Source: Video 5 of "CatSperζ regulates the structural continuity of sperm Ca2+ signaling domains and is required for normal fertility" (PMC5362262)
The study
The authors identify proteins of CatSper, a calcium channel complex in the tail of sperm, make mice lacking the CatSperz gene (also called Tex40), and test the swimming and fertility of their sperm.

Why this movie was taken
It is part of the study of how sperm swim and rotate in thick fluid. Live mouse sperm from the cauda epididymis, uncapacitated (not incubated to become able to fertilize), swim freely in HEPES-HTF medium with 0.3% methylcellulose, which raises viscosity, at 37°C. They had 10 min to disperse and were filmed within the next 5 min. Left, panel A: CatSperz +/- (heterozygous, the control). Right, panel B: CatSperz -/- (null). Transmitted light, 10x objective; no fluorescent marker. Caption: 50 frames per second, 2 s movies; the playback speed of this file is unsure. No clock or scale bar is visible.

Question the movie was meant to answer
How do uncapacitated sperm with and without CatSperζ move in viscous medium: what paths do they take, how do their tails move, and do they rotate about their long axis?

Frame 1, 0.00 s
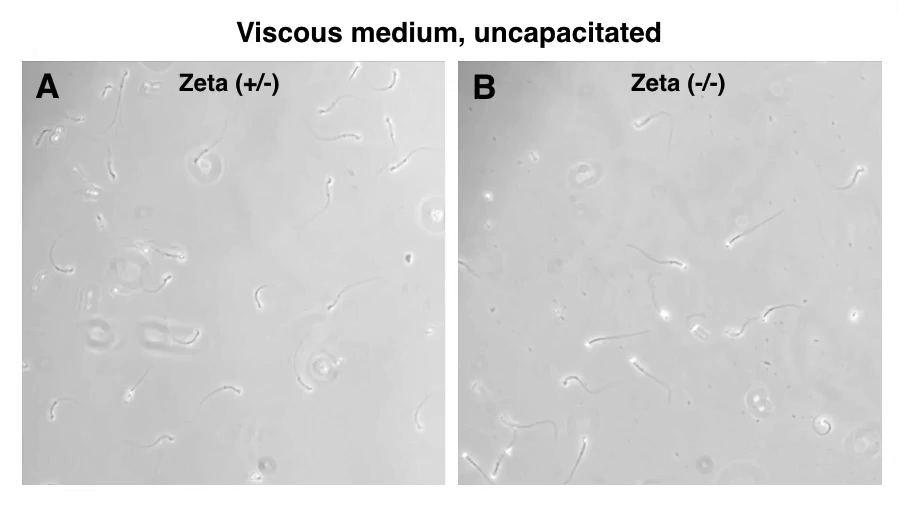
Each cell here is a mouse sperm: a hooked head carrying the DNA, a thick midpiece packed with mitochondria, and a long, thin principal piece. Dynein motors slide the axoneme's microtubules, and regulated sliding becomes bending waves that push on the fluid. CatSper sits in the principal piece membrane, where other work places it in four lengthwise stripes; it admits calcium, especially once the cytoplasm turns alkaline during capacitation. In mice lacking CatSperζ, the stripes are reported to be interrupted and the calcium current reduced but not abolished, with a stiff proximal tail. Methylcellulose raises drag on every bend, so the comparison tests whether that tail can still propel and roll the cell before capacitation.

In this instant, control flagella are caught in varied arcs and shallow S-shapes, some bent near the head. Several null sperm hold a fairly straight midpiece, with curvature farther down the tail, while others bend clearly and one is coiled, perhaps damaged. This hints at proximal stiffness, but a single beat phase cannot establish it. Bright, blurred heads and foreshortened tails show that cells lie at different depths or tilts. Path and rolling, which would show as the flat head alternating between face and edge, need later frames.

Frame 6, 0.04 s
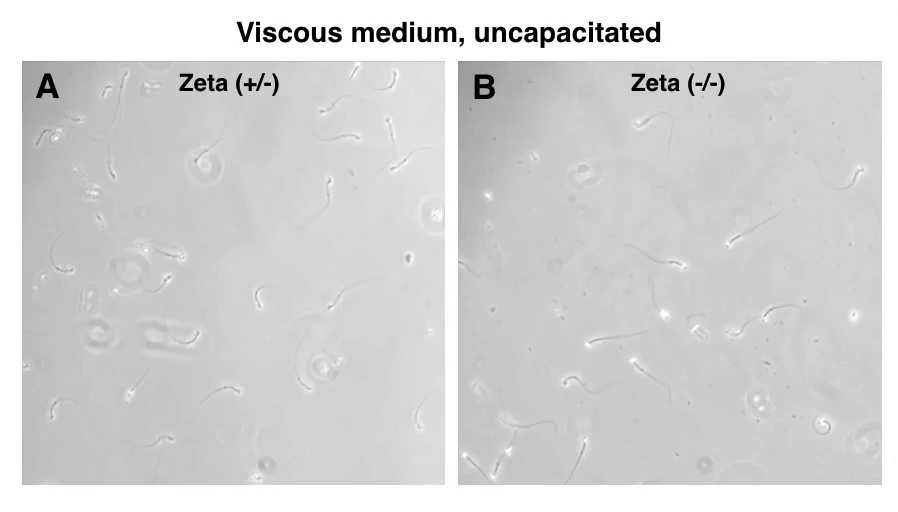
Neither genotype has moved at all over this interval. Control and null sperm keep the same head positions and the same tail shapes right out to the thin distal tips, including the null sperm with a straight midpiece and curved thin tail near the centre of its field. No head turns from face to edge, so rolling cannot be judged in either group.

This stillness says nothing about motility or CatSper, because both fields share it completely: even drifting, out-of-focus cells stay fixed, so each panel is probably being held on one opening image. The labels also probably run about four times too short, since the paper's companion videos fit a file played at 30 frames per second, which would make this interval about 0.17 s. In other work, uncapacitated mouse sperm beat several times per second (PMC4354980), so live cells should have shown part of a beat by now. The straight midpieces of some null sperm therefore remain a single-phase observation; a stiff proximal tail would have to stay straight while the bend beyond it reverses.

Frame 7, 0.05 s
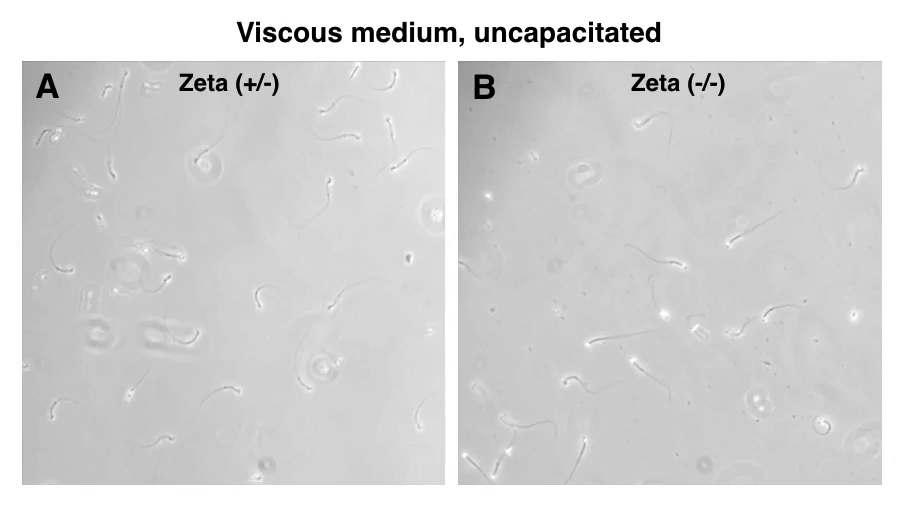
Neither genotype advanced its beat over this step. Control sperm keep the same arcs and shallow S-shapes, and null sperm keep theirs, including the cells with a nearly straight midpiece and the one bent sharply just behind its head. No bend travels toward a tail tip, no head moves forward, and none turns from face to edge.

The two fields still appear to be held on their opening images, so the lack of motion says nothing about dynein activity, calcium entry or drag from the methylcellulose. It also adds no second beat phase, so proximal stiffness and loss of rolling in the null sperm remain untested.

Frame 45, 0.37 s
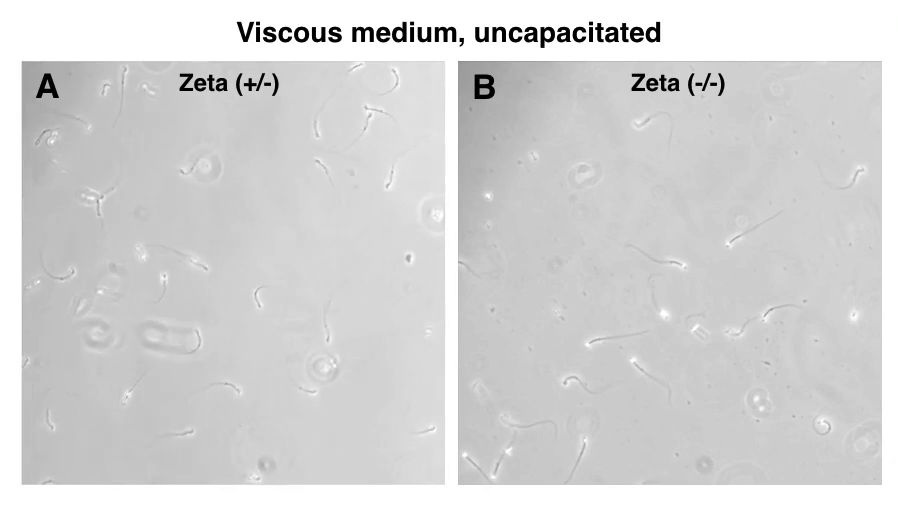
The control sperm have started to beat and progress, so their dynein-driven bends generate net thrust even in methylcellulose. Near the centre-left of the control field, a sperm advances head-first by roughly a head-plus-midpiece length. Another near the bottom advances as its front switches between curved and straight every two or three frames. That would be roughly 11 bends per second if the file plays at 30 frames per second, though this is close to what the sampling can resolve. Its front always curves to the same side, so its beat looks asymmetric and it does not show its other cheek. Higher in the field, several control sperm begin to veer toward their left as they advance. Others reorient or look shortened as parts leave focus, and a few hardly move.

Null sperm keep their positions and shapes right to the tail tip, and their out-of-focus neighbours are equally fixed. Proximal stiffness alone would not freeze the distal tail or the drifting cells, so the null panel is being held on one image. Stiffness and rolling in the null sperm remain untested.

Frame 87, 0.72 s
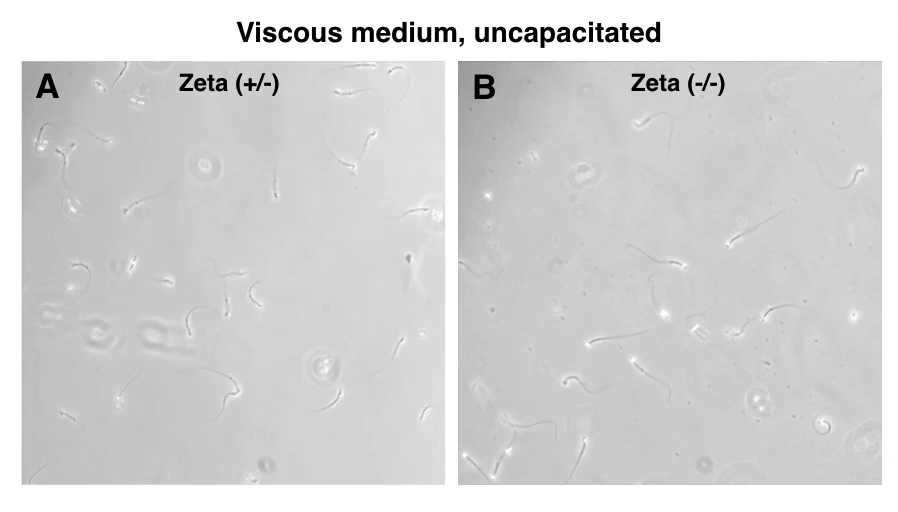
Control sperm swim along curved paths and many circle in the same sense. Three in the upper part of their field have turned through roughly half a circle since they began moving, all counterclockwise as viewed, and a fourth has turned through more than a quarter. Each travelled along its path nearly twice as far as it ended from its start, or somewhat less for the fourth. Their heads stay dark with little change in brightness, without the repeated edge-on flashes that rolling should give. In other work, mouse sperm that do not roll circle because their asymmetric beat is never averaged out, the sense depending on which cheek faces the surface (PMC4354980). These controls therefore probably swim flat, same cheek down. One complex of cells bends its path the other way.

Bending reaches the front of the tail: near the bottom, one sperm keeps alternating between a straight front and a hook on one side. Toward the side of the field, several sperm meet at their heads, and two then move on together, which fits adhesion. A C-shaped sperm keeps its arc, and other bright, shortened cells tilt out of the focal plane.

The null panel is still held on one image, so the genotypes cannot yet be compared.

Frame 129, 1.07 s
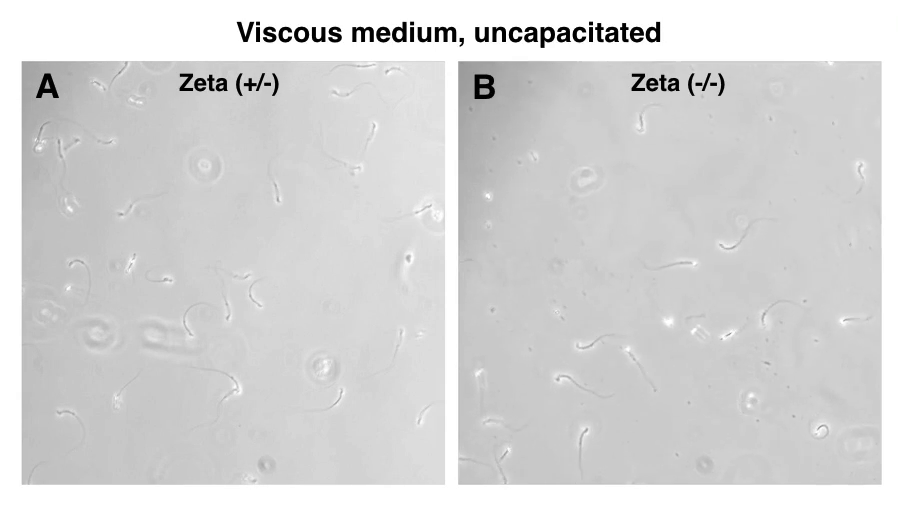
The CatSperζ-null sperm are now clearly beating and moving head-first, so their axonemal dyneins can drive thrust in methylcellulose without this subunit. In the middle of the null field, one sperm goes from a nearly straight tail to a curved front with an S-shaped tail, while its neighbour hooks and straightens again. Both advance only a small fraction of a tail length, but the null panel has been moving for only the last few frames, so this says nothing about slow swimming. Their front regions bend and are not wholly rigid before capacitation; a milder stiffness remains possible.

The neighbour's head is dark while its front is hooked and flashes bright as its tail straightens, and a cell lower in the field does the same. In other work, this brightening with a straight-looking tail marks the moment the flat head stands on edge during a roll (PMC4354980). A bright, end-on cell near the side of the field also comes to lie with its tail in view. A full turn is not yet resolved.

The control panel is now held still after its own run, so the genotypes must be compared across different playback intervals.

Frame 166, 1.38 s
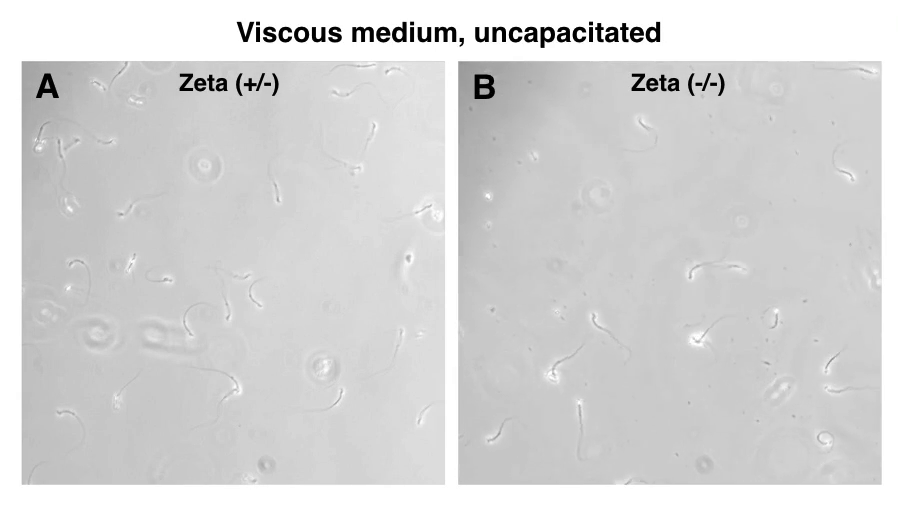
The CatSperζ-null sperm swim steadily, and several appear to roll. In two cells lower in the null field the dark, hooked front swings to one side, the head flashes bright as the tail looks straight, and the hook then appears on the opposite side. The sequence repeats, as expected if the flat head passes from one cheek, through its edge, to the other. One sperm that crosses the middle shows it too. A planar beat with rhythmic tilting could mimic this. A full cycle takes about 0.13 to 0.23 s by label, or one to two per second if the file plays at 30 frames per second. These cells keep fairly straight paths, which fits rolling averaging out an asymmetric beat (PMC4354980). A null sperm near the top instead keeps its curve on one side and pivots counterclockwise almost in place.

The two middle sperm have met and passed each other, each advancing more than half its visible length. Their strongly bending fronts argue further against a rigid proximal tail.

Nearby, separate sperm have converged, heads together, into a bright knot with several tails; lower down, two more have met at their heads and stayed together. Adhesion is likely, though overlap could contribute. The coiled cell stays coiled. The control panel remains held.

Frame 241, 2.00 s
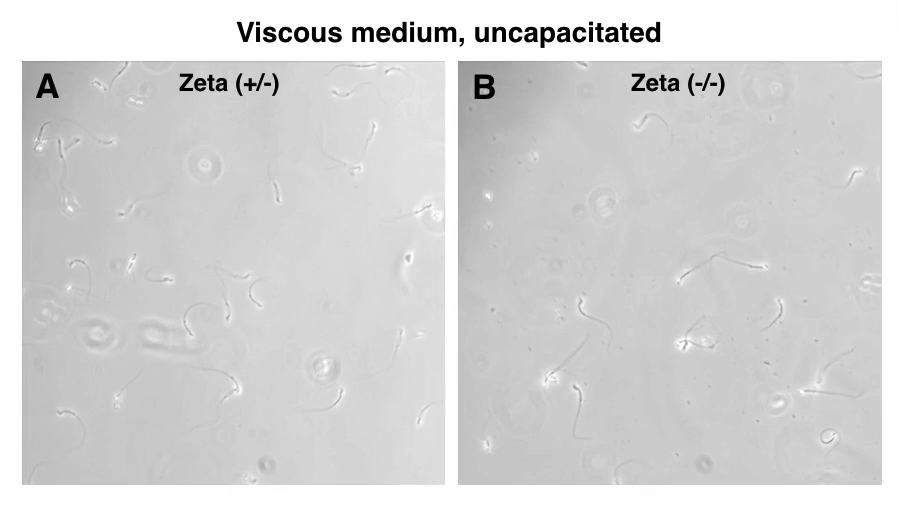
The CatSperζ-null sperm swim on for only the first 0.1 s of this interval; from about 1.49 s their panel is held like the control, so the final stillness is not a loss of motility. In that short run, the two crossing cells in the middle of the null field draw farther apart, heads leading, until only their thin distal tails meet, and near the side another cell moves ahead of its neighbour. The front of the tail still flexes: one middle cell goes from hooked to nearly straight. Straight fronts in these cells are therefore moments in a repeating cycle, not fixed rigidity, though bend amplitude could still be reduced.

Lower in the field, two cells each show the hook on one side, a bright straight front, then the hook on the other side. This is another half turn by the same signs, so rolling probably continues without CatSperζ. A low cell with its tail in view shortens to a bright spot as it tips end-on, while another foreshortened cell shows more of its tail.

The coiled cell stays coiled, and the knot of sperm rearranges its tails in place, their thrusts probably opposing one another.

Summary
Sperm swim when dynein slides the axoneme's microtubules and regulated sliding becomes bending waves that push on the fluid. CatSper calcium entry modifies those bends, mainly after capacitation according to other work. Here, before capacitation and in methylcellulose, both genotypes beat and swim. The control panel is live only from about 0.25 to 0.75 s and the null panel only from about 0.99 to 1.49 s; all other stillness is a display hold. Each run is 60 frames, which fits a full 2 s recording played at 30 frames per second, so labelled times are probably about four times too short. Control CatSperζ +/- sperm bend from just behind the head, and many circle in the same sense, some through about half a turn. Null sperm also progress: two pass each other near the middle and draw apart on fairly straight paths. Their fronts hook to alternate sides while their heads flash bright, which fits rolling. Basic thrust therefore does not need CatSperζ, and rolling probably does not either.

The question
The movie answers this partly. Paths: four control sperm turned through roughly 145 to 195 degrees over their run, ending at about half to two thirds of the distance they swam, while another stayed fairly straight; four null sperm stayed fairly straight, and another pivoted in place. Net displacement over equal runs was similar, about one visible sperm length. Tails: both genotypes bend from the front backward, which argues against complete proximal rigidity in the null, but amplitude and milder stiffness were not measured. Rotation: three null sperm repeatedly show hook, bright straight front, opposite hook, with a full cycle one to two times per second at 30 frames per second. In other work these signs mark rolling (PMC4354980). Tracked control sperm show no such alternation and probably swim flat. One field per genotype, differing focal depth and few cells prevent assigning this difference to CatSperζ.

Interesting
1. Several control sperm circle counterclockwise together. Known non-rolling mouse sperm circle in a sense set by the cheek facing the surface (PMC4354980), so these cells probably share one orientation near a surface. I am fairly sure of the paths, less of the cause. Filming both genotypes at set heights above the glass would test it.

2. Front bending differs between cells: one control sperm bends near 11 times per second and another control head swings at 4 to 5 per second, assuming 30 frames per second, whereas rolling null fronts swing only one to two times per second. The fastest rate may be distorted by dropped exposures, and rolling may hide faster bends. The original 50 frames per second recordings would settle this.

3. Sperm join at their heads in both genotypes. Null sperm that were separate at 1.07 s converge into a many-tailed knot by about 1.3 s, and another null pair meets lower down; several control sperm also meet, two moving on together. Other work reports sperm attaching at the head (PMC4354980). Adhesion is likely, but overlap is possible. Focal stacks and cluster counts with and without methylcellulose would distinguish them.

